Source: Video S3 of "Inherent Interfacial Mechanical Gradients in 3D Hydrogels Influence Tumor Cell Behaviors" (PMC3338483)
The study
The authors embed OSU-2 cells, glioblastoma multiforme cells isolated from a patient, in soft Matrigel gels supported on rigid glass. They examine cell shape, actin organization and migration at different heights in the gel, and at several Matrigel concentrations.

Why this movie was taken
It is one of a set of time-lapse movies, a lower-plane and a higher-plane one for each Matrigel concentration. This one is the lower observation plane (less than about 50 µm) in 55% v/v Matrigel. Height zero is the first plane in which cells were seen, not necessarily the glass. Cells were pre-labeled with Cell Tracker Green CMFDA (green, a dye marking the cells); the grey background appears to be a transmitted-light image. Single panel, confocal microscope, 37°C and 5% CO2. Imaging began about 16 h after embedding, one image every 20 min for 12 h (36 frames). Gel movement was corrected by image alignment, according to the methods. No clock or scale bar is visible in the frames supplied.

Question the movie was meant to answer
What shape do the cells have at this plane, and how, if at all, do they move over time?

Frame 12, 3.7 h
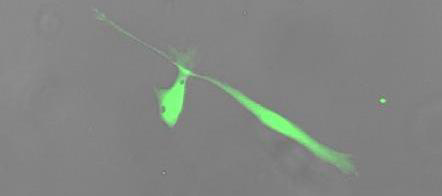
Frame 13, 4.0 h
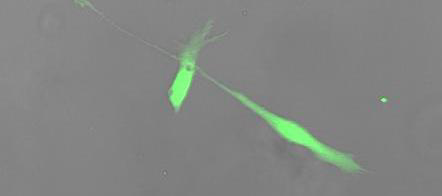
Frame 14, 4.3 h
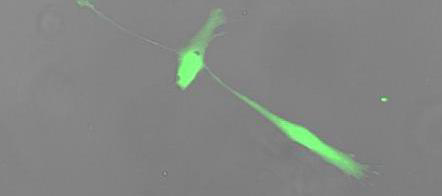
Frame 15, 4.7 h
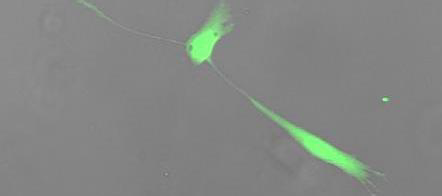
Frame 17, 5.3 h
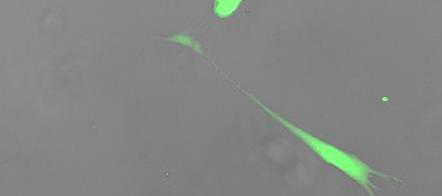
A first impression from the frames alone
A crossing cell drags a neighbour's trailing process; the anchor then fails and the neighbour later reverses. Seen: contact at 3.7 h, a bow on both sides at 4.3 h, a drawn-out corner at 4.7 h, separation by 5.0 h, recoil by 5.3 h, slip-back from about 6.7 h and clear reversal by 7.3 h. Inference: mechanical contact may dislodge an anchor and reset polarity late, rather than repel the cell at once as in contact inhibition of locomotion. Against this, the body was already slowing by 5.0 h, the cell was near its greatest visible length before the recoil, and the old front lost its spiked branch at 6.0-6.7 h, just as the slip-back began. Front failure or over-extension could be enough.

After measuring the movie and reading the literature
Passing cell tugs neighbour's tail; reversal cause unproven
In the one crossing seen, a brain-tumour cell pulled a neighbour's thin tail sideways and the neighbour later turned round, but only one of four tail retractions seen was followed by a turn, so the tug cannot be called the cause.

The proposed cause fails the only test available here. Of four rear retractions seen in three cells, one was followed by a reversal. The deciding experiments (many crossings against isolated cells, depth, tail cutting, a view of the front) cannot be done with these files.

What is seen is one event. A spindle-shaped glioblastoma cell moves to the lower right, trailing a thin process. A second cell climbs from below and meets that process at 3.7 h. The process first bends slightly toward the newcomer, then is carried along: its deviation from its chord goes from -4 px at 3.7 h to +12, +13 and +22 px at 4.3, 4.7 and 5.0 h. Before contact the same measure gave +5 to +8 px, so the last value and the cusp at the passing cell's rear carry the claim. A speck nearby moved about 1 px. Drag is likely; contact in depth is inferred. At 5.3 h the far arm has collapsed to a bulb. 'Anchor' is the wrong word: the tip was growing outward at 3.3-4.0 h.

The reversal is real. The body advanced until 5.3 h, almost stopped by 5.7 h, turned at 6.0 h and lost about 93 px by the end (second tracker).

Against the causal link: the same cell's rear recoiled at 1.7 h with no neighbour near, and the body then sped up. An S5 cell lost its tail and moved on. An S7 tail shortened while the body crept forward. These controls are imperfect: other gel concentrations, a neighbour's process alongside in S5, and a front touching other cells in S7.

Against my own reading: the stall precedes the visible shrinking of the front spikes at 6.0-6.7 h, and much of the front is out of frame. A tail contribution to the stall stays possible. A chemical contact response also has some support: in S5 a process withdrew soon after reaching a neighbour, and here the regrown rear process pointed twice along the passer's exit, though also along the cell's own old path.

The source passages and migration figures do not report the event. Back-and-forth 3D motion and translocation after rear ablation are published (PMC9395190), and rear retraction is known to support forward motion (PMC6863396). What remains is one example of tail dragging; the polarity reset is untested and unlikely.

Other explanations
(1) Tug and loss of the rear hold trigger repolarization (first reader): about 20%. For: time order, and a stall within about 20 min of collapse that precedes visible front loss. Against: 3 of 4 rear retractions had no reversal; gap of 0.7-2 h. (2) Chemical contact response (late repulsion, or attraction along cell 2's path): about 10%. For: the new rear process points up-right, the way cell 2 left, at 5.7 and 7.7 h; in S5 a process that reaches a neighbour's rear at 6-7 h withdraws quickly by 7.3-7.7 h. Against: the process also points up-left along the cell's own old path at 6.7-7.0 h and from 8.7 h; the cell moves toward the contact site, not away. (3) Obstacle or gel change at the front, outside the frame: about 10%, untestable. For the bow only: (4) gel-carried displacement or registration artefact, about 5%; a nearby speck stayed within about 1 px. (5) Overlap at different depths with no contact, about 15%; the cusp that grows with cell 2's rear argues against it, but depth was not measured.

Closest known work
Nearest opened: PMC9395190 (passages). Same: cells in 3D matrix that move persistently or back and forth, contraction-extension cycles at both ends, oscillating nucleus-free fragments, and laser ablation at the back followed by contraction and translocation. Differs: no neighbour pulling the tail. PMC6863396 (passages): low membrane tension at the rear reinforces rear retraction and persistent forward motion in 3D; this goes against rear loss as a cause of reversal. Abstracts only: PMC5161303 (collisions on lines: reverse, stick or walk past; no tail dragging), PMC5988567 (matrix adhesions dismantled at neural crest contacts), PMC4398973 (forces order hemocyte repulsion). Left as new: only a single example of a passing cell bending and apparently freeing a neighbour's trailing process in a gel. Eight searches did not return such a report, but classic work on tail-release spreading and cadherin tugging was not retrieved either, so absence is weak evidence.

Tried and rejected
Gel drift as cause of the bow or the reversal (under 5 px against about 93 px). Tracker error in the reversal (second tracker agrees). Spliced or repeated frames: none noticed by eye. Row-by-row ridge reading failed near cell 2 and was replaced by a path tracer, itself noisy by several px. Axis kymograph near 200-250 px contaminated by cell 2. S5 tracker jumps before frame 12; later frames only used. S7 tracker jitters by several px, including backward steps, so only its net forward drift is used. 'Slowing by 5.0 h': true against the 2.3-2.7 h peak, but the 5.0-5.3 h step was still 18.9 px by one tracker and about 9-14 px by the other. 'Greatest visible length': not used; both ends reach the frame edge. Micron scale: not applied.

